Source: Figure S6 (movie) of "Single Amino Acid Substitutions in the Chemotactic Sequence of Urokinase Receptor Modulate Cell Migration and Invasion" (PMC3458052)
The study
UPAR is a cell-surface receptor involved in cell migration. The authors change one residue, serine 90, in its chemotactic sequence to glutamic acid or proline, express the normal or altered receptors in cultured human cells, and test adhesion, signalling, migration and invasion.

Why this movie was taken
It is one of five scratch-wound movies of HT1080 human fibrosarcoma cells (parental, empty vector, extra wild-type uPAR, and the two mutants). Here the cells, which already make their own uPAR, are stably transfected with extra wild-type uPAR (HT1080/uPAR S90). A confluent layer was scratched with a pipette tip and kept in medium with 10% serum at 37°C, 5% CO2. Transmitted light, no fluorescent marker; single panel, one field. The stated schedule is one image every 30 min for 20 h; the file has 39 frames and no clock. A white rectangle and a black line labelled 675,68 µm are drawn over the scratch.

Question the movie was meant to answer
How do these cells behave around the scratch, and how does the wounded area change, if at all, over time?

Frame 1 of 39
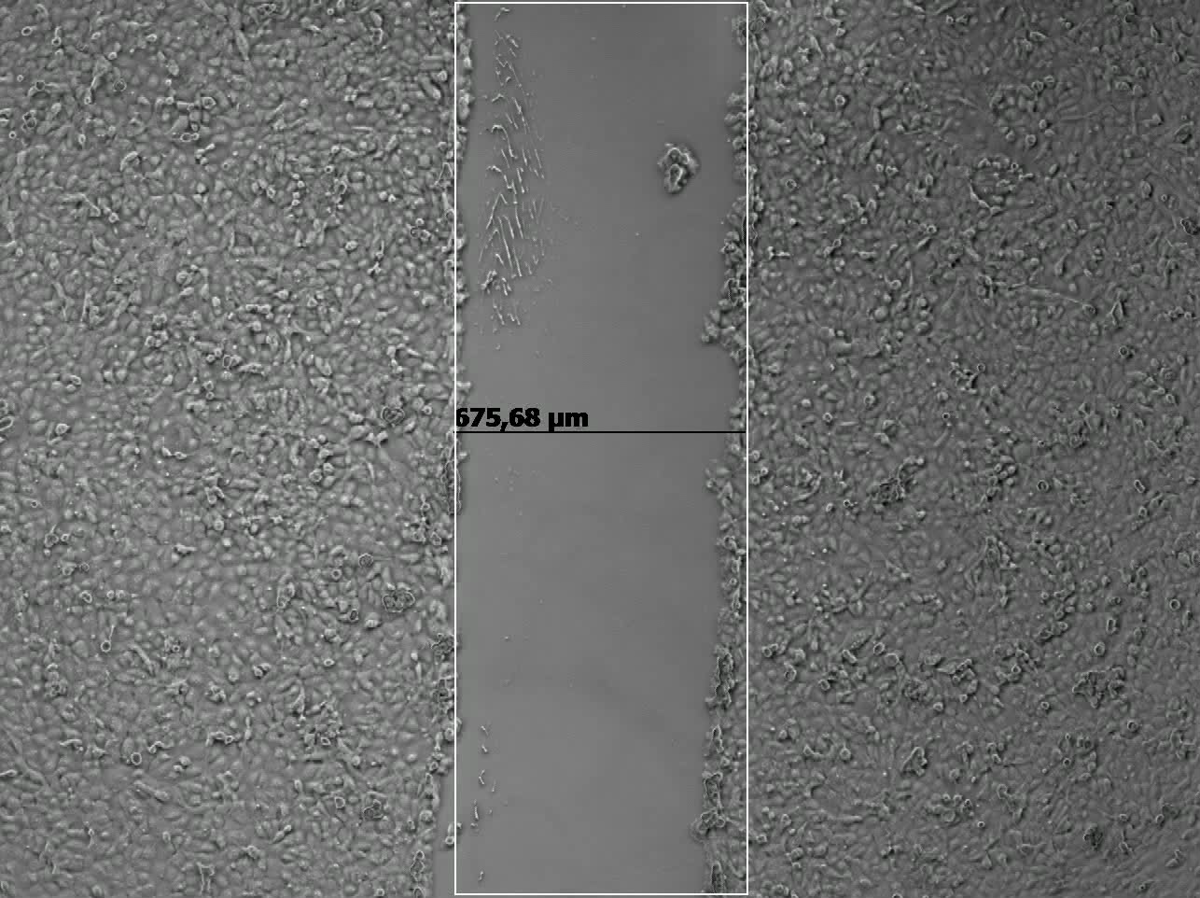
These HT1080 cells are fibrosarcoma cells of mesenchymal type, which typically hold their neighbours loosely and crawl individually, by actin-driven protrusion at the front, integrin grip and rear contraction. Their uPAR, boosted here by extra wild-type receptor, is a GPI-anchored protein with no cytoplasmic tail. In other work it binds urokinase and the matrix protein vitronectin, and it signals through partners such as integrins and formyl peptide receptors, the latter engaged by the chemotactic sequence that contains serine 90 [PMC5342356]. The scratch frees space and asks whether cells carrying this intact sequence will move into it. Serum supplies vitronectin and growth factors, so division could also help fill the gap.

The layer has been wounded, and the cells have not yet visibly begun to invade. Two densely packed sheets face an almost bare strip about 600 µm wide; the drawn 676 µm mark also takes in part of the right margin. Rounded, heaped cells line the margins, especially the right one, probably pushed up and detached by the tip, and I see no broad protrusions reaching inward. One clump and a patch of oblique streaks, probably scraped cell or matrix residue, remain in the gap. Rounded cells scattered over both sheets, some in tight clusters, may be dividing, loosely attached or dying; one frame cannot distinguish these.

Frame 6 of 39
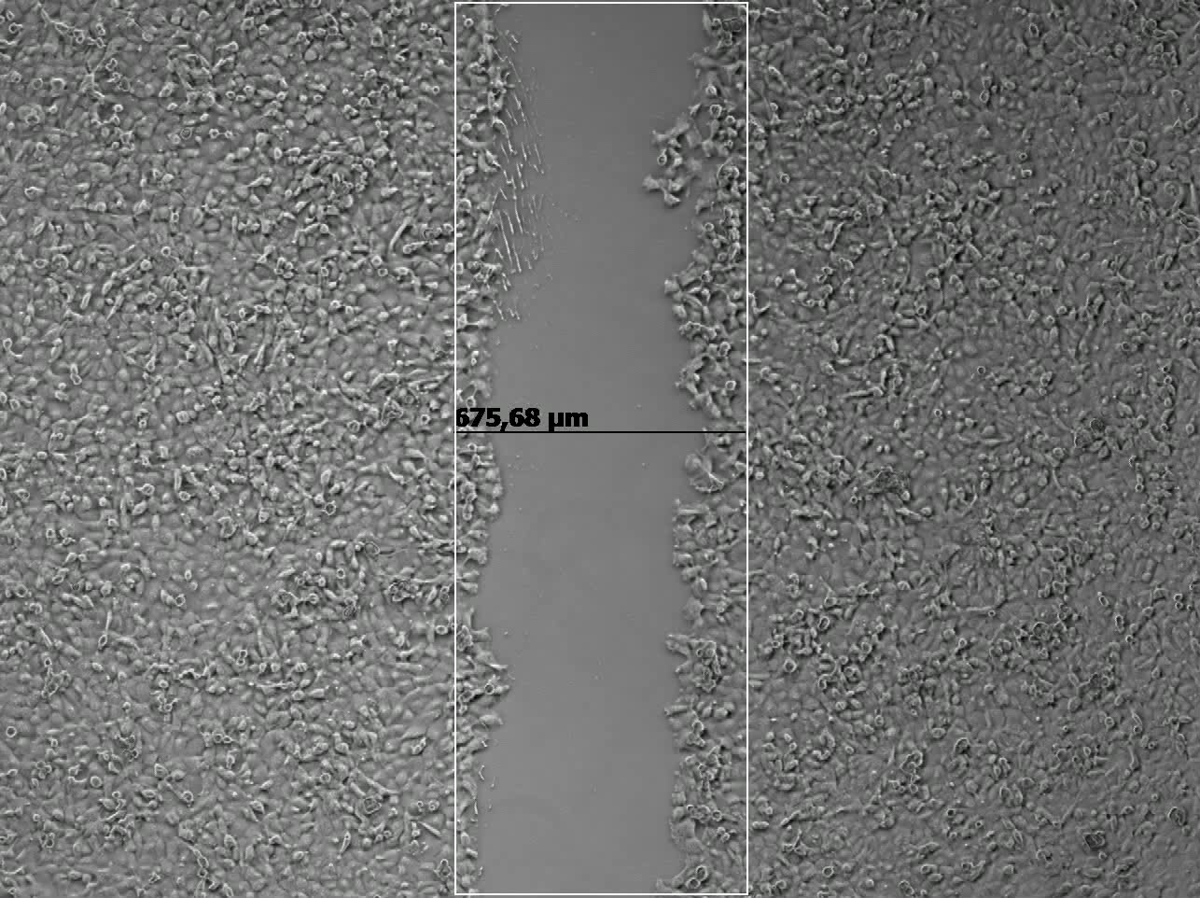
The cells have begun invading from both sides, with no obvious long lag: both margins are already creeping inward within the first few frames and continue steadily. The open strip narrows from roughly 600 to 425 µm in about 2.5 h on the stated schedule, or some 30-40 µm/h per edge. That is too fast for division to be the main cause, so crawling must dominate. The fronts become ragged and loosely packed, with small groups jutting ahead, as expected of fibrosarcoma cells that hold each other weakly. Probably Rac-driven protrusion and integrin grip on serum vitronectin, to which uPAR can contribute, power this advance; this movie alone cannot show how much the extra receptor adds.

The clump I called probable residue was living cells: it loosens, spreads into separate cells and nearly meets the right-hand front. The streaks stay put as left-hand cells move over them, consistent with residue stuck to the dish. Behind the fronts, more cells look rounded or raised, perhaps loosening or dividing, though focus may contribute.

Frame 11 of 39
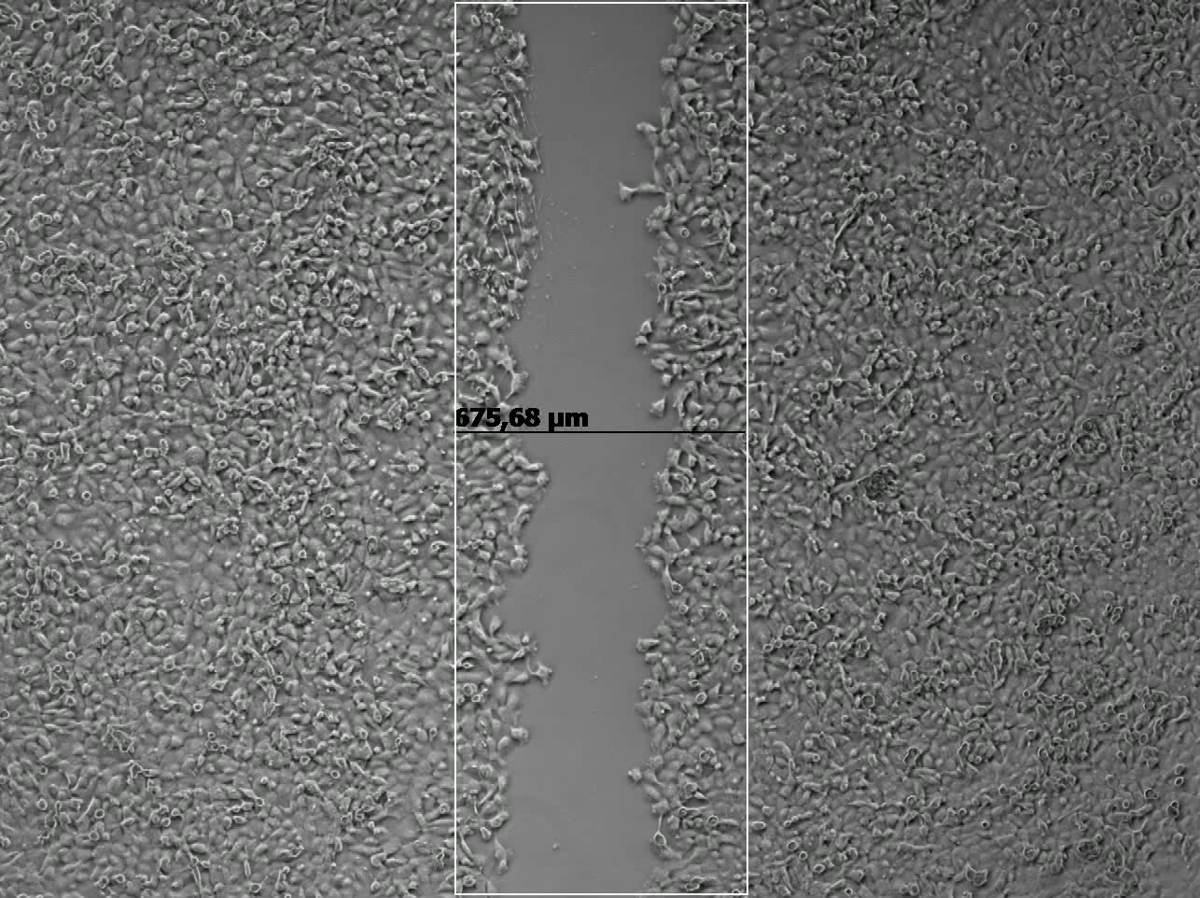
The cells keep invading from both sides at nearly the earlier pace: the open strip narrows from about 425 to 295 µm, or some 25-30 µm/h per edge on the stated schedule, with the two fronts contributing about equally. Many cells at the right margin that were rounded and heaped are now spread or elongated, as expected when cells regain grip and polarise toward free space.

The advance is loose but not scattered. The surviving clump has joined the right front, and one cell there reaches into the gap with a broadened front and a long, thin rear, the shape of a crawling cell whose tail releases late. A small group on the left also juts ahead, yet almost no cell breaks away completely. Crowding behind, and probably contact repulsion between neighbours, would bias these individual crawlers outward without tight junctions.

The left front has largely overrun the streaks without obvious delay, so that residue is no barrier. Both sheets stay dense behind; division may help, but I cannot identify it here.

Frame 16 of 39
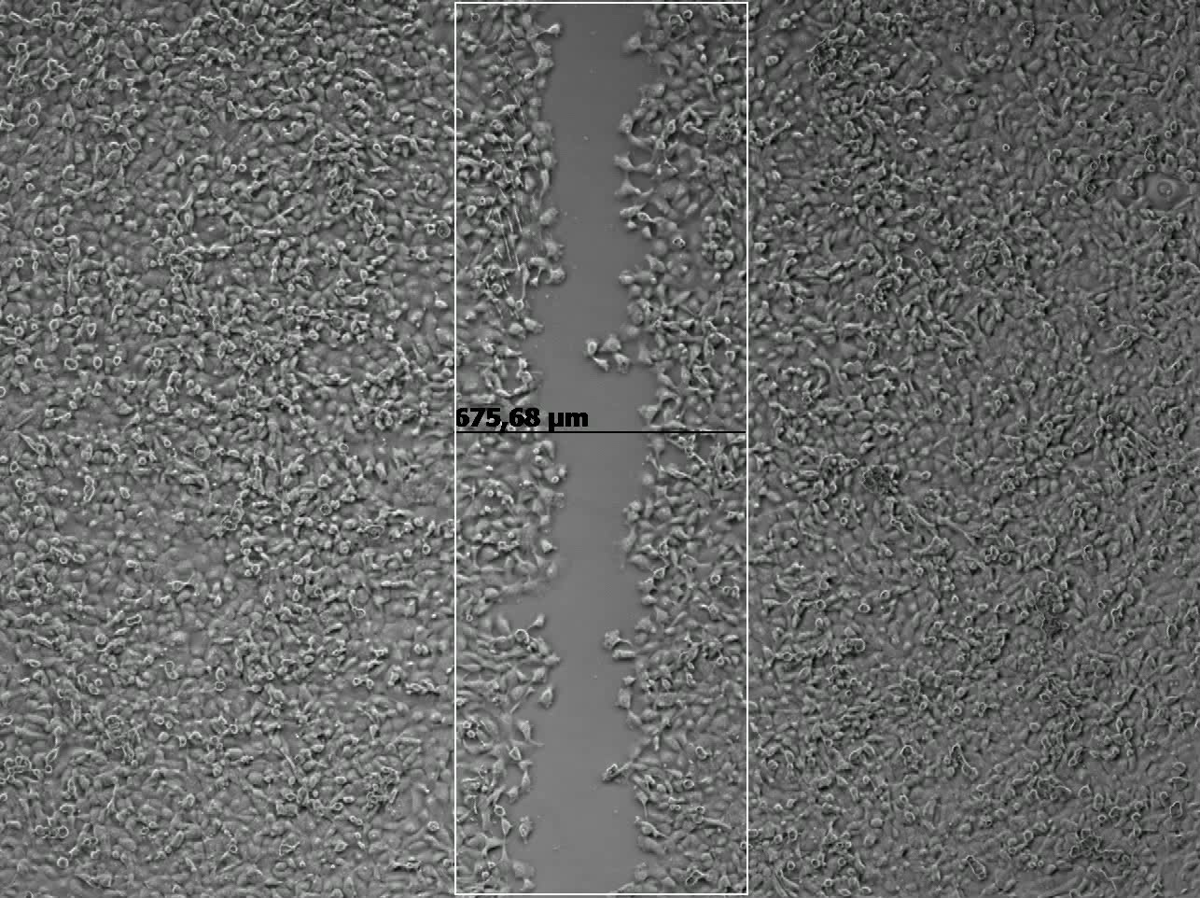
The cells keep closing the gap from both sides, but somewhat more slowly: the open strip narrows from about 295 to roughly 200 µm, or about 20 µm/h per edge on the stated schedule. Falling density behind the leaders, with bare patches now opening between cells near both fronts, could weaken the outward bias. The uneven margin makes this slowing approximate.

Leading is temporary. The long-tailed cell on the right shortens its rear but makes little further headway, and neighbours come level with it; the jutting group on the left also largely stalls. Meanwhile, a few other right-hand cells push out and now sit almost separate from their front, so cohesion is looser than I suggested earlier. This turnover fits crawlers that each protrude, stall and turn, with free space biasing the population rather than fixed leaders pulling a sheet.

The streaks remain in place beneath or among the left-hand cells. Whether extra uPAR affects speed or persistence needs the comparison movies.

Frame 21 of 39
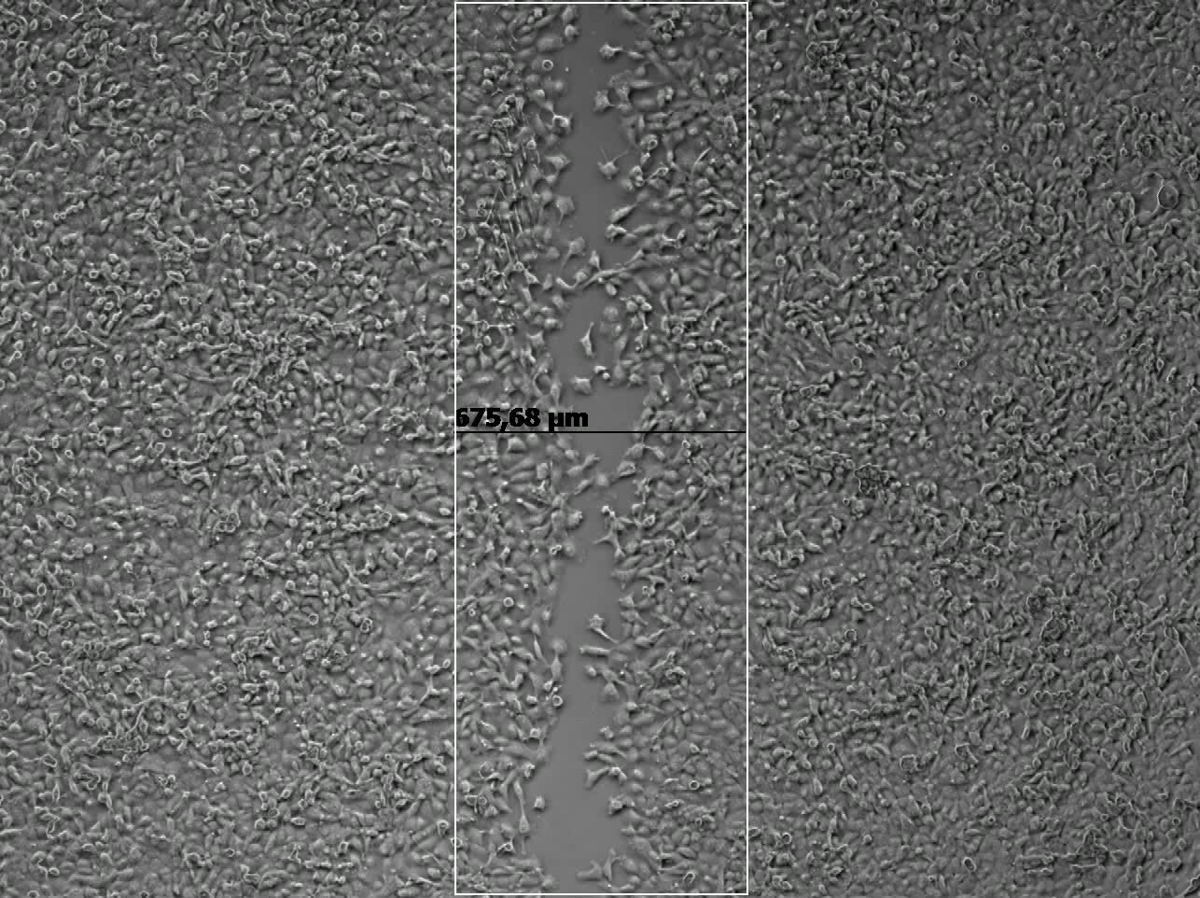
The two populations have met: near the lower end of the residue streaks, elongated cells from the right reach cells of the left front by about 9.5 h and form a loose bridge across the scratch, and by 10 h a second bridge forms farther along. Elsewhere the strip still narrows, from about 200 to very roughly 110 µm on average, close to the previous pace of nearly 20 µm/h per edge, so the invasion continues without much further slowing. The right-hand cells cover slightly more of that distance.

The front cells behave increasingly as individuals. The small group that had pulled ahead on the right separates into spread or elongated cells, one lying partly along the gap rather than across it; others extend thin processes, which could be protrusions or retraction fibres. Weak adhesion between neighbours probably allows this, and it makes closure patchy: contacts form wherever crawlers happen to meet, while the end farthest from the streaks narrows at a similar pace but, having started wider, remains the widest part at about 150 µm. One left-hand front cell rounds up in the last two frames, perhaps preparing to divide. Whether contact makes the cells stop or turn is not yet clear.

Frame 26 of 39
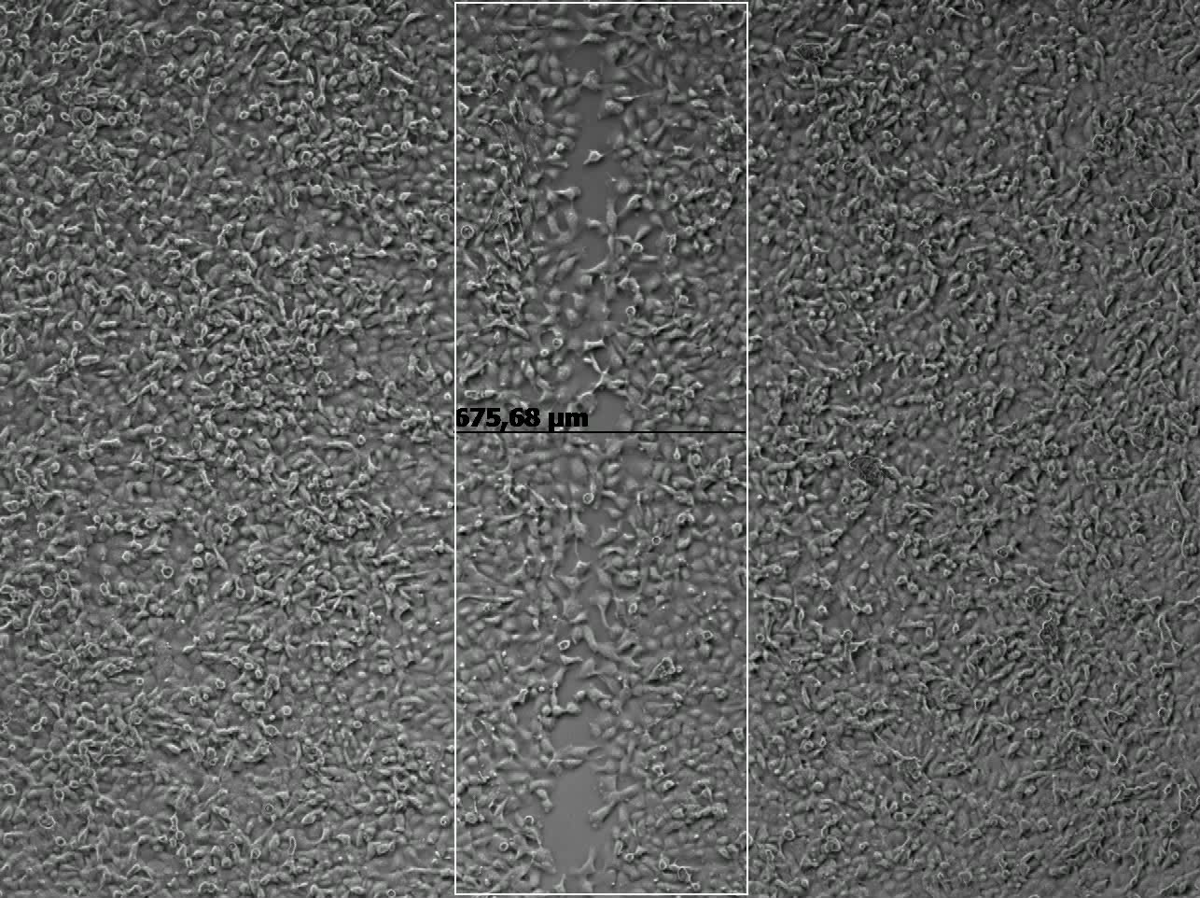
The cells are now joining across the scratch at many points, turning the continuous strip into separate bare pockets, and over half its length is bridged. Most of the middle stretch holds a loose, mixed population in which I can no longer tell left-hand from right-hand cells. The widest end narrows from roughly 150 to 90 µm on average, about 12 µm/h per edge, so cells that still face free space keep crawling but more slowly than before.

Contact does not reopen the gap: around the earlier bridges the cells rearrange and others fill in beside them. Brief repulsion between individuals could still be missed at 30 min intervals. The newly covered ground holds fewer, more spread cells than the sheets behind, supporting migration as the main source of closure. Division adds to it: the left-hand front cell that had rounded up pinches into two, and the daughters flatten side by side within about an hour; a right-hand cell appears to do the same. One multipolar cell in a remaining pocket makes little net progress, perhaps because it protrudes in several directions at once.

Over the residue streaks, cells look more crowded than their neighbours; the residue may retain them, though it did not block the front. Apparent alignment there may come from the streaks themselves.

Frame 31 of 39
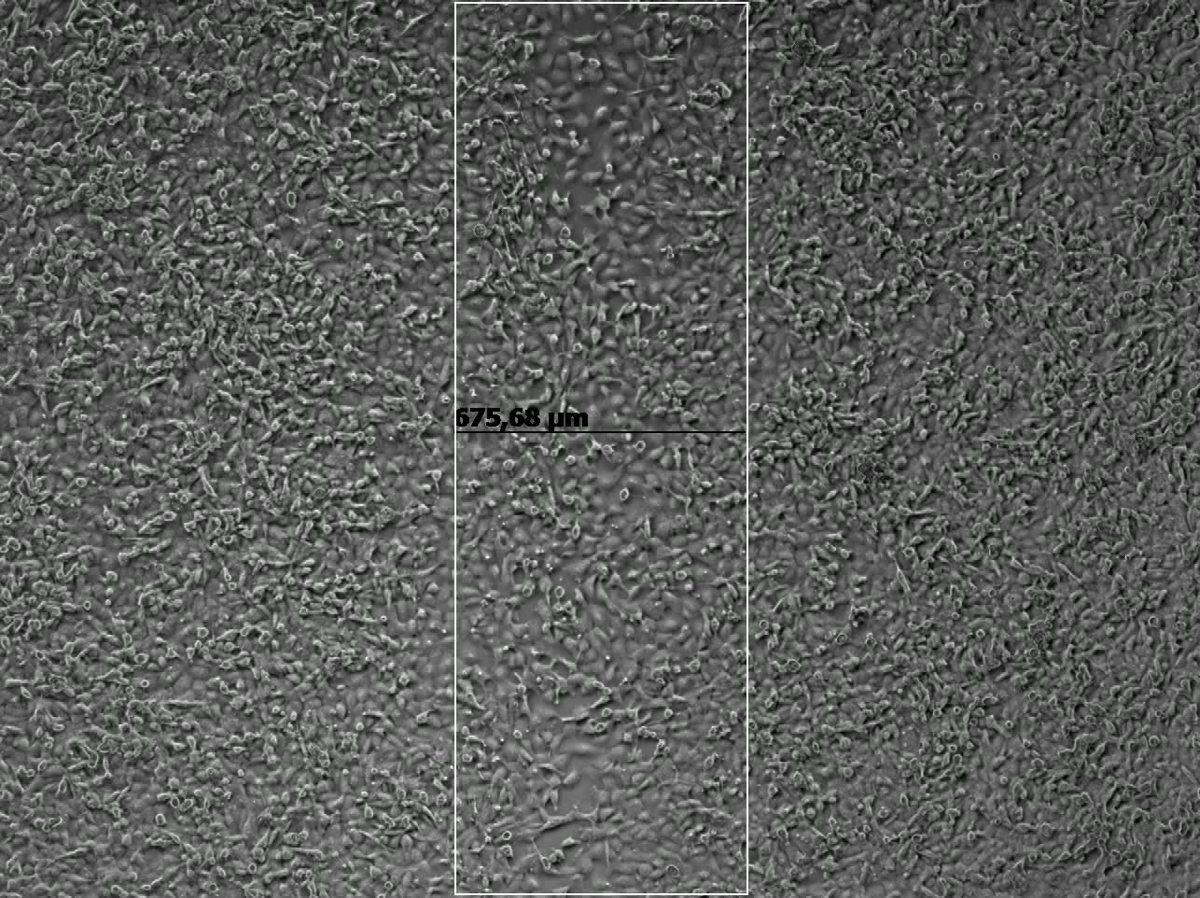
The cells have now all but closed the wound: by about 15 h on the stated schedule, the last large pockets break up and only small bare patches remain near the old midline. The long pocket at one end shrinks progressively as cells enter from both sides; at the other end, elongated cells reach across the former opening and divide what is left. Crawling into nearby free space still explains this best, because the new cover stays thinner than the sheets behind, but division adds some cells: the multipolar cell in the long pocket draws in its processes, rounds up and appears to split in two. Its earlier lack of progress may therefore have partly reflected approaching mitosis.

Meeting does not freeze them. Cells in the bridged middle keep changing position and orientation, and those in the left-hand sheet also rearrange, so motility is not confined to wound-edge cells. This fits a transformed line, which in other work carries activated N-RAS [PMC3857815], with weak contact restraint. With little free space left to bias them, their movement probably becomes less directed. Whether wild-type uPAR hastened closure still depends on the control movies.

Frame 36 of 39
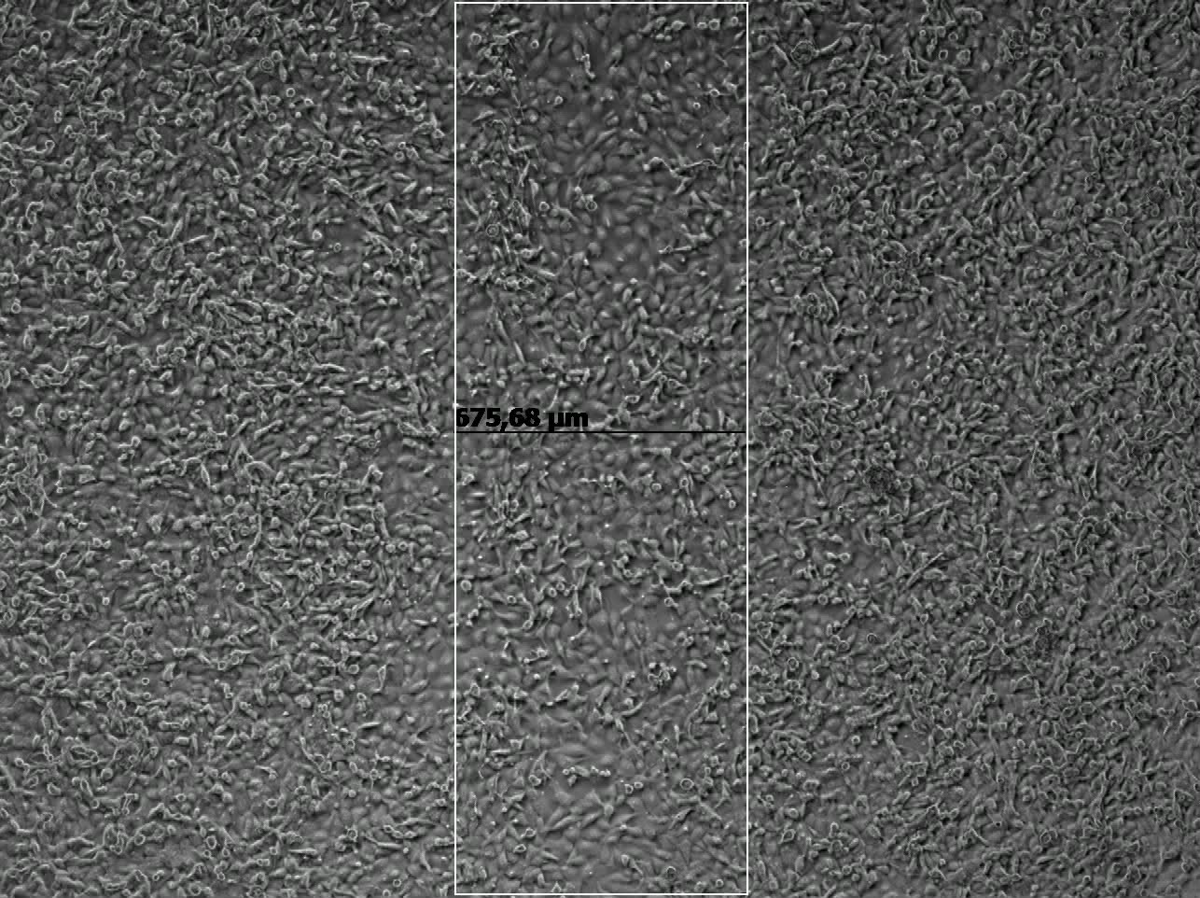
The cells have closed the wound: the last pockets on the old midline fill by roughly 16-16.5 h on the stated schedule, and no continuous bare strip remains at 17.5 h. Both former pockets now hold spread, often elongated cells, which probably kept crawling into whatever free space was left beside them.

The fronts have gone, but motility has not. Cells across the healed strip and in the left-hand sheet keep changing neighbours and orientation without a common direction, and small thin patches open within that sheet as others fill. Raised cells gather in short chains and loose clusters, so cells may be climbing over one another, as weak contact restraint would allow. The compact cluster in the right-hand sheet is different: it has been there since the start and stays in place.

The strip is still flatter and more sparsely topped with raised cells than the sheets, though it is becoming fuller. Division contributes to this late filling: a rounded cell in one former pocket becomes two touching cells that then flatten. HT1080 cells typically double in about a day, so division may matter more now than in the early advance. Cells remain crowded along the residue, supporting local retention or guidance.

